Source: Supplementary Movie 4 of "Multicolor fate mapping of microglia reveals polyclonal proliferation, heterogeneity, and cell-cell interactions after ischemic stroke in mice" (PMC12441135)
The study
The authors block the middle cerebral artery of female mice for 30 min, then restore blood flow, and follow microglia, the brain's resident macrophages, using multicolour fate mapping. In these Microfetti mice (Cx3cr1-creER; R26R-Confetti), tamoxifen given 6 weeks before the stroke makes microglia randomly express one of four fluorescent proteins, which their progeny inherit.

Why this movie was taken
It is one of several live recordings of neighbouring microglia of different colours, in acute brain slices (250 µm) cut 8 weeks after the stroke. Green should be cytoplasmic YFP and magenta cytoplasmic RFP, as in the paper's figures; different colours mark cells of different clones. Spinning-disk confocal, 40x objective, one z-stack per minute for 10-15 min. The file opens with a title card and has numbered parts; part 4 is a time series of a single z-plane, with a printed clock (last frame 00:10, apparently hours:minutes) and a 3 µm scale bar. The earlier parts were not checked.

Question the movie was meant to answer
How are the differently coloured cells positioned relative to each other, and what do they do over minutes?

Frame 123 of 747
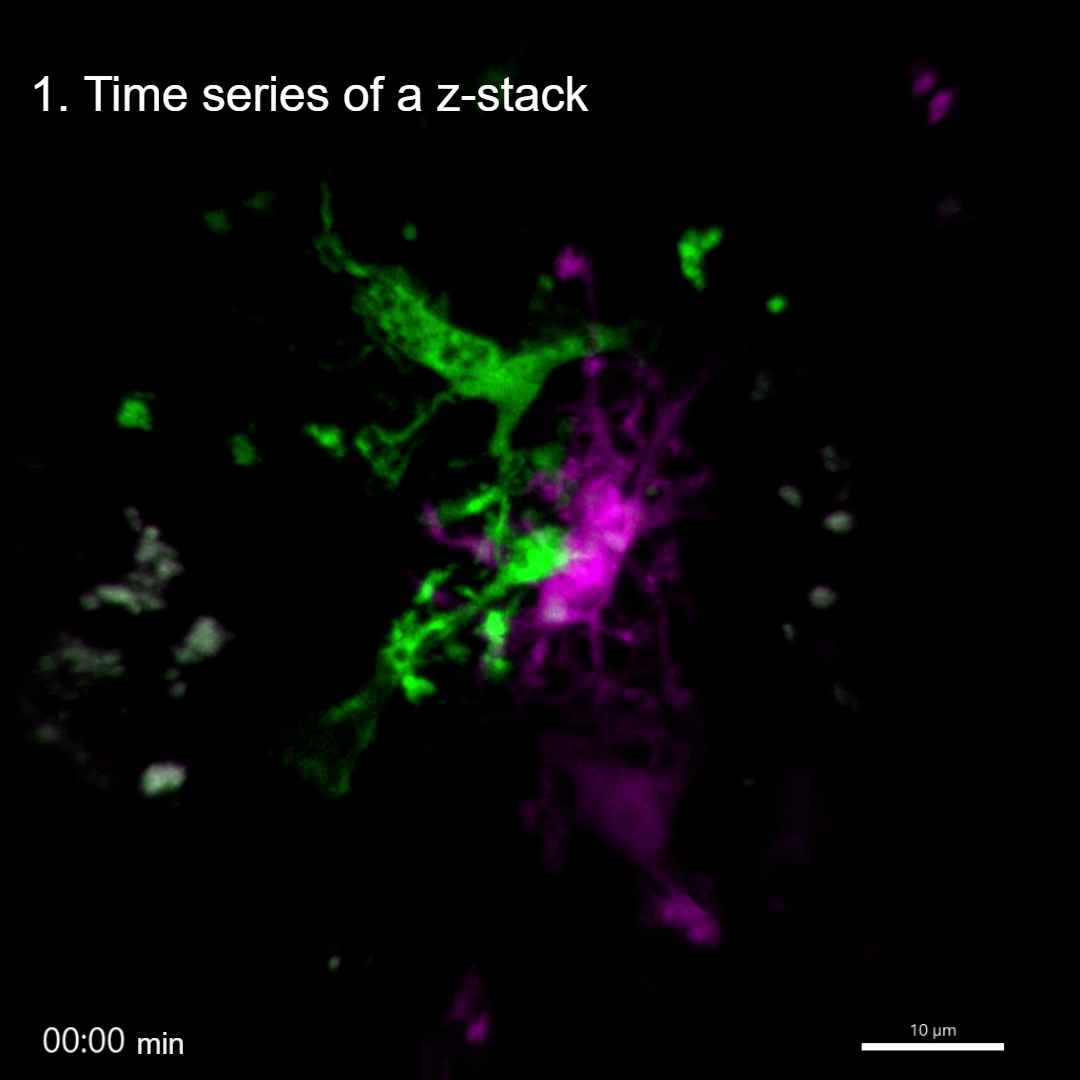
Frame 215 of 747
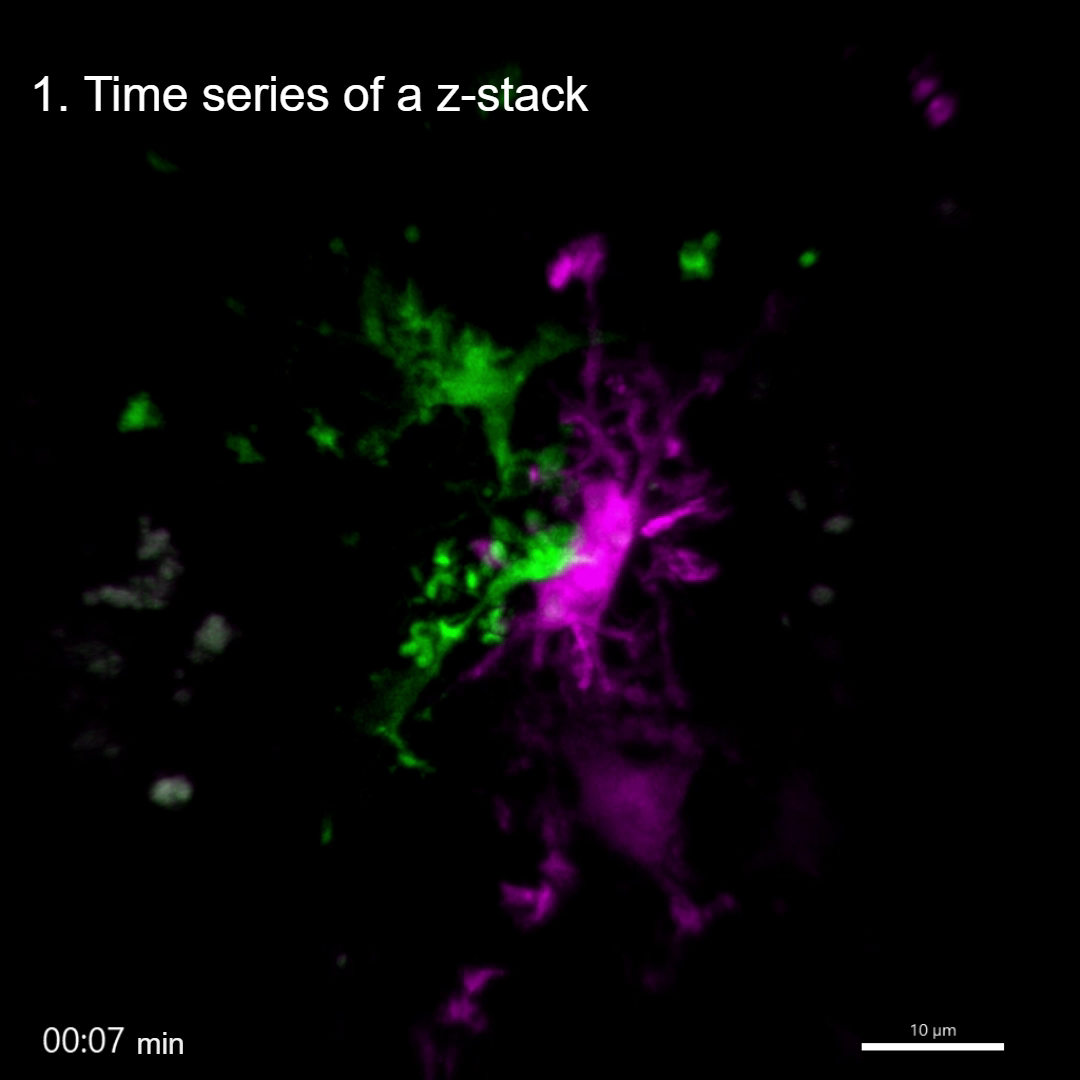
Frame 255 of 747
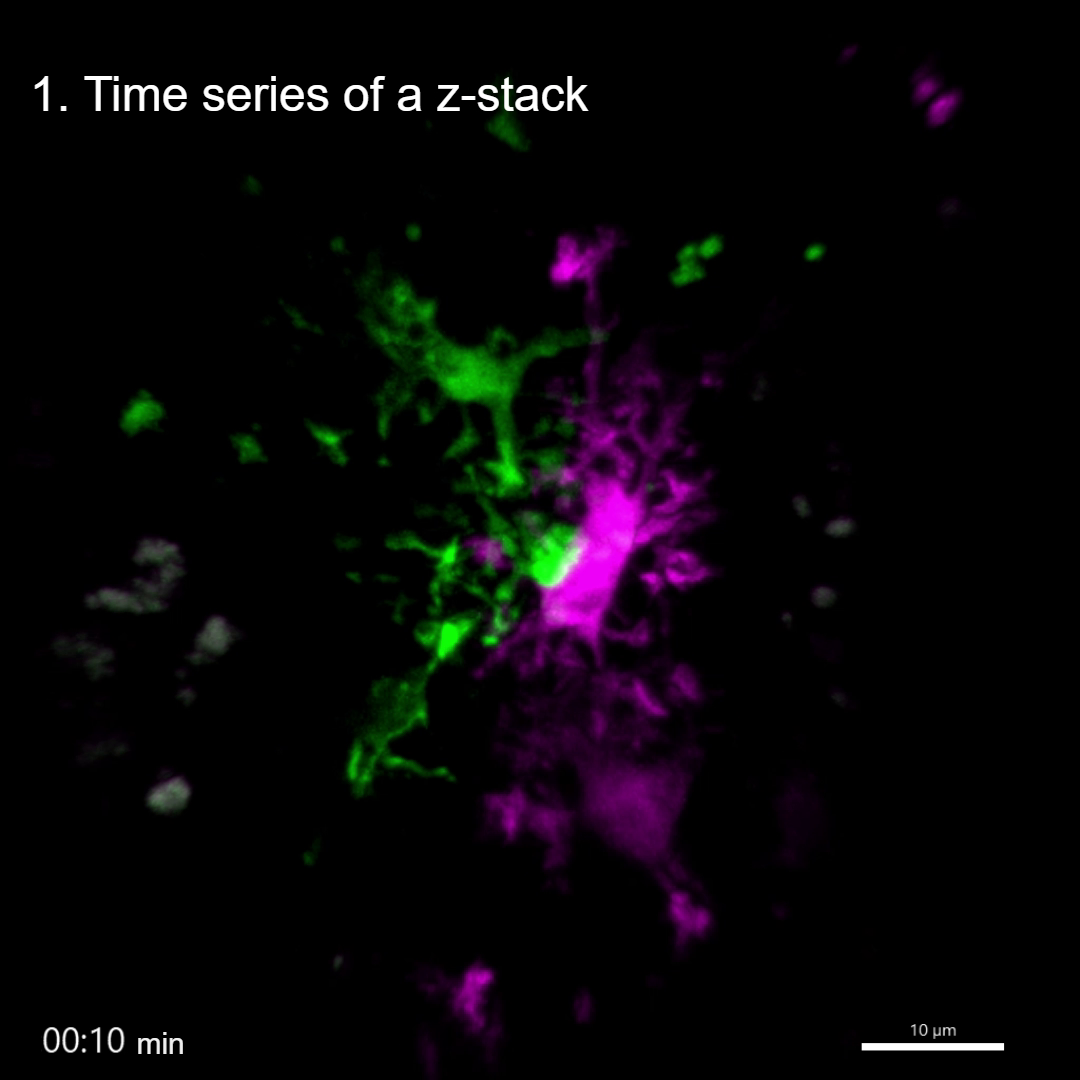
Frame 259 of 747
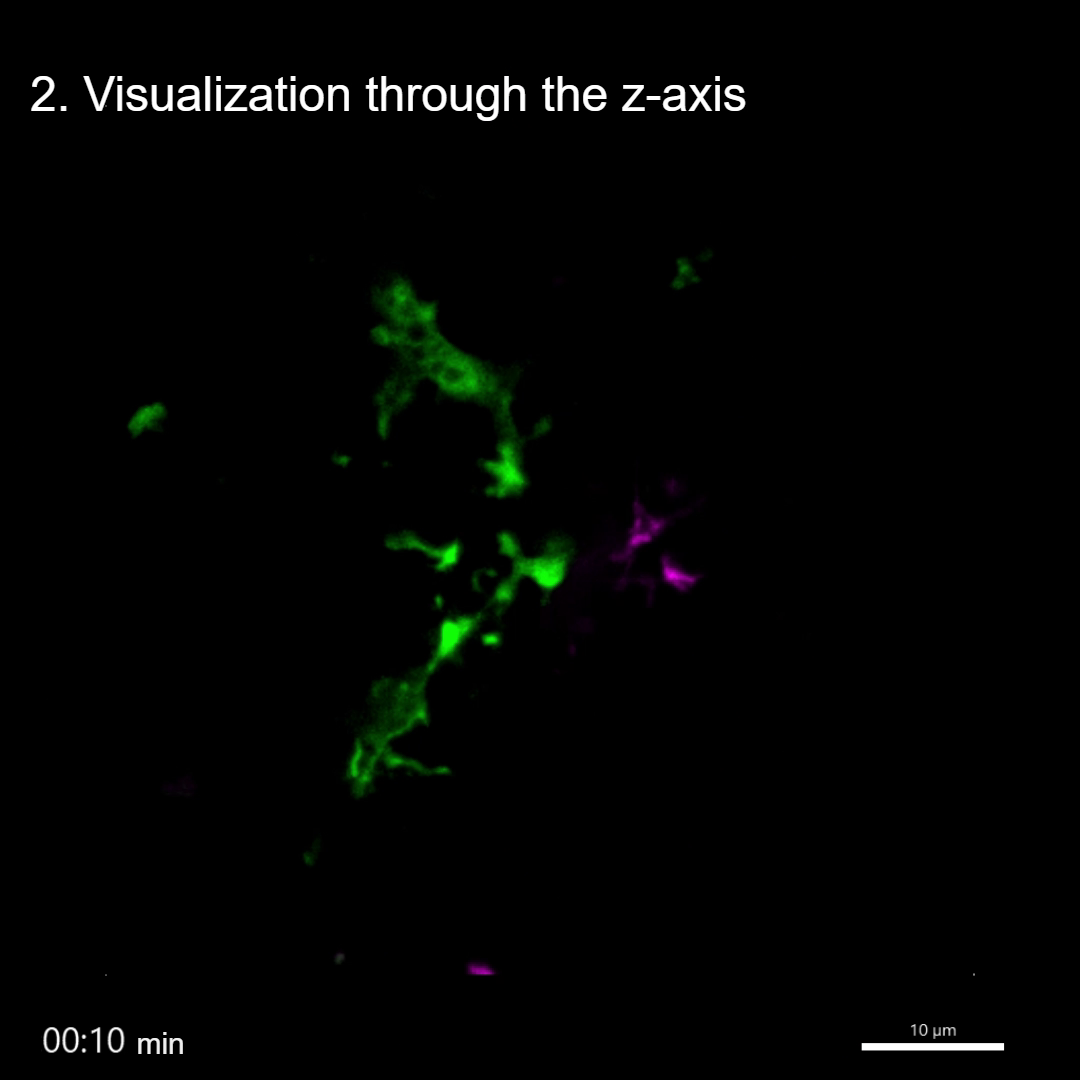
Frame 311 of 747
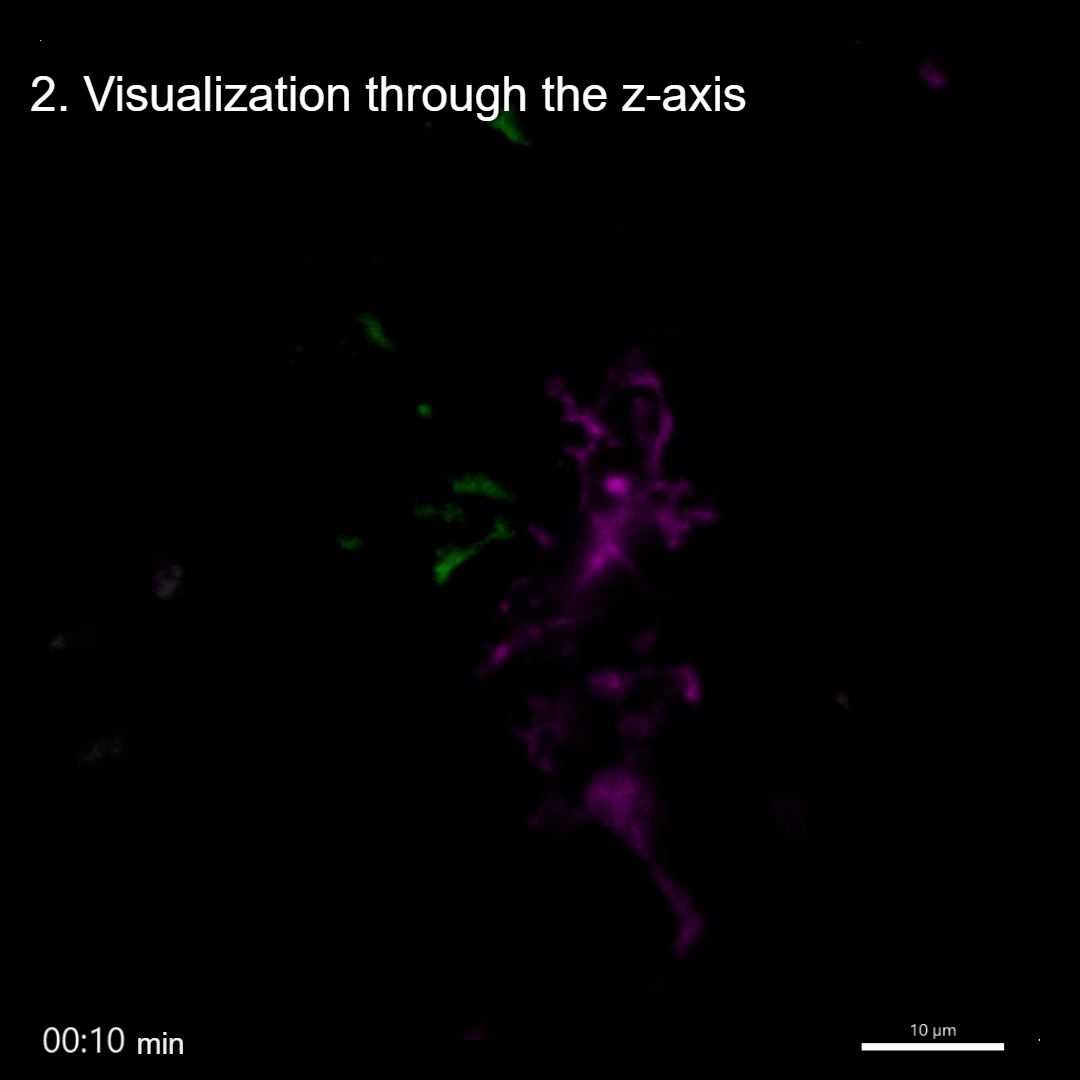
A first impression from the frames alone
The YFP 'soma' may be a lobe or a largely pinched-off piece of a cell, not a nucleated soma. Seen: the body is only about 4 µm across in plane. At 0-2 min a broad foot abuts it and a thin thread links it to the lower YFP arm. By 10 min the foot is separated by a deeper notch, the thread is faint, the side facing away from RFP is lobulated, and a new strand runs from the foot toward the larger YFP cell. Shallower sections at 10 min still show a beaded process leaving the body. Known: nucleated microglial somata are usually wider. Inference: this could be a lobe of the larger YFP cell, a soma cut off-centre or a fragment losing its links. Calling it a soma-soma contact depends on which.

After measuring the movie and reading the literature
Small green cell body: soma likely, unproven
A small green object pressed against a magenta microglial cell looks as if it is losing its connections in one optical plane, but whole-stack views show a weakening yet visible link to its lower branch in all 11 minutes, so it is more likely a small ordinary cell body than a detached piece, although without a nuclear dye this cannot be settled.

In Movie 4 a compact YFP body lies along an RFP microglial soma, and the authors call the pair a flat soma-soma contact. The first reader asked whether this one body is really a soma. The tests that would decide it cannot be run here: there is no nuclear dye, bleaching or electron microscopy, and a z-sweep exists only at 10 min.

The body is indeed small, with about half the projected area of three of the four YFP bodies measured in Movies 2, 3 and 5. In part 4's plane the lower thread and foot link fade and a new strand appears.

Complete separation is not seen. In whole-stack projections a link to the lower arm is visible in 11 of 11 minutes, although it weakens from 82 to 28 grey levels. At 10 min, sections that part 4 misses show a neck to a beaded process, and the foot still joined to the body. Movement through a fixed plane explains part of the fading; true thinning is not excluded, and projection can bridge gaps.

Whose body it is remains less certain. The link to the larger YFP cell is low (12-18) in 5 of 11 minutes, when the arm link is 37-59. But it reaches 28 or more in the other 6, and at 10 min it is slightly stronger than the arm link, both in projection (36 against 28) and in 3D (37 against 30). The 3D test therefore does not favour an independent cell. Nor does bulk, whose ranking against the larger cell changes with threshold.

For a soma, the body spans 12 sections with its widest part inside the stack, so it is not a soma cut off-centre. It is the brightest YFP mass, and it sends processes out at several depths. Its size fits the 3-6 µm given for microglial cell bodies in an electron microscopy review. A bright inner zone might be a nucleus, but it is small and the display saturates. I put a small soma at about 65%, and a lobe or an anucleate swelling at about 30% together.

The paper does not test soma identity for this live pair in the passages I read. Fig. 6b shows nuclei in both cells of a fixed flat pair, so the category does not rest on this movie. Supplementary Fig. 9b was not supplied. What remains is a caution about one pair, not a new biological event.

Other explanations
1. Lobe of the larger YFP cell, about 15%. For: same colour; projected link at or above 28 in 6 of 11 minutes; stronger than the arm link at 10 min in projection and in 3D. Against: link 12-18 in 5 of 11 minutes (2, 5, 6, 7, 8) while the arm link is 37-59; the body is brighter, though saturation, depth and expression confound brightness. Tubes below the display floor would be missed.
2. Swelling of a process whose soma lies outside the stack, about 15%. For: small size; body and lower arm both reach the first section; bright zone small for a nucleus. Against: several processes at different depths; no other soma seen along the arm.
3. Fragment being pinched off, about 4%. For: single-plane thread and foot link fade, and the projected arm link weakens 82 to 28. Against: link visible in 11 of 11 projections; neck and foot joined in other sections at 10 min.
4. Soma cut off-centre, about 1%. Against: 12 sections with an interior maximum.
Artefacts checked: display brightness dips at 5-6 min in body, larger cell and arm together; YFP saturates; arrows cover part of the body edge at 0-4 min; MIP overlap can create false bridges.

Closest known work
- PMC12441135 (source, opened): same pair, labelled flat soma-soma contact; soma identity assumed live, Hoechst shown only in another, fixed pair.
- PMC5996933 (EM review, opened at passages): nearest on the size question. Microglial cell bodies 3-6 µm with a thin rim of cytoplasm. This body fits; the review does not treat live contacts or this model.
- PMC8527836 (opened at passages): F-actin connections and nanotubes between microglia exposed to alpha-synuclein; similar threads, different setting, no soma-like body at issue.
- PMC7982483, PMC12782555 (not opened): live microglial imaging, context only.
Left as new: only a caution that soma identity in this one live pair is unproven. Searches for fragments or swellings mistaken for somata found no match, in a limited title-and-abstract search.

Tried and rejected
- 3D connectivity as proof of which cell owns the body: rejected, since the larger cell joins at the same thresholds.
- Bulk relative to the larger cell: threshold-dependent, not decisive.
- Nuclear shadow: not usable because of saturation; the bright zone is suggestive only.
- Brightness to assign ownership: confounded.
- Interpolation test of sweep sections: inconclusive (green R² mostly 0.84-0.93), so volumes are conditional.
- Single-plane path values to the foot: target jumped in 3 of 11 minutes (5, 6, 8), which were dropped.
- Positive check: Movie 2's YFP body measured 18-20 µm² in sections 307-317 at half of display maximum.

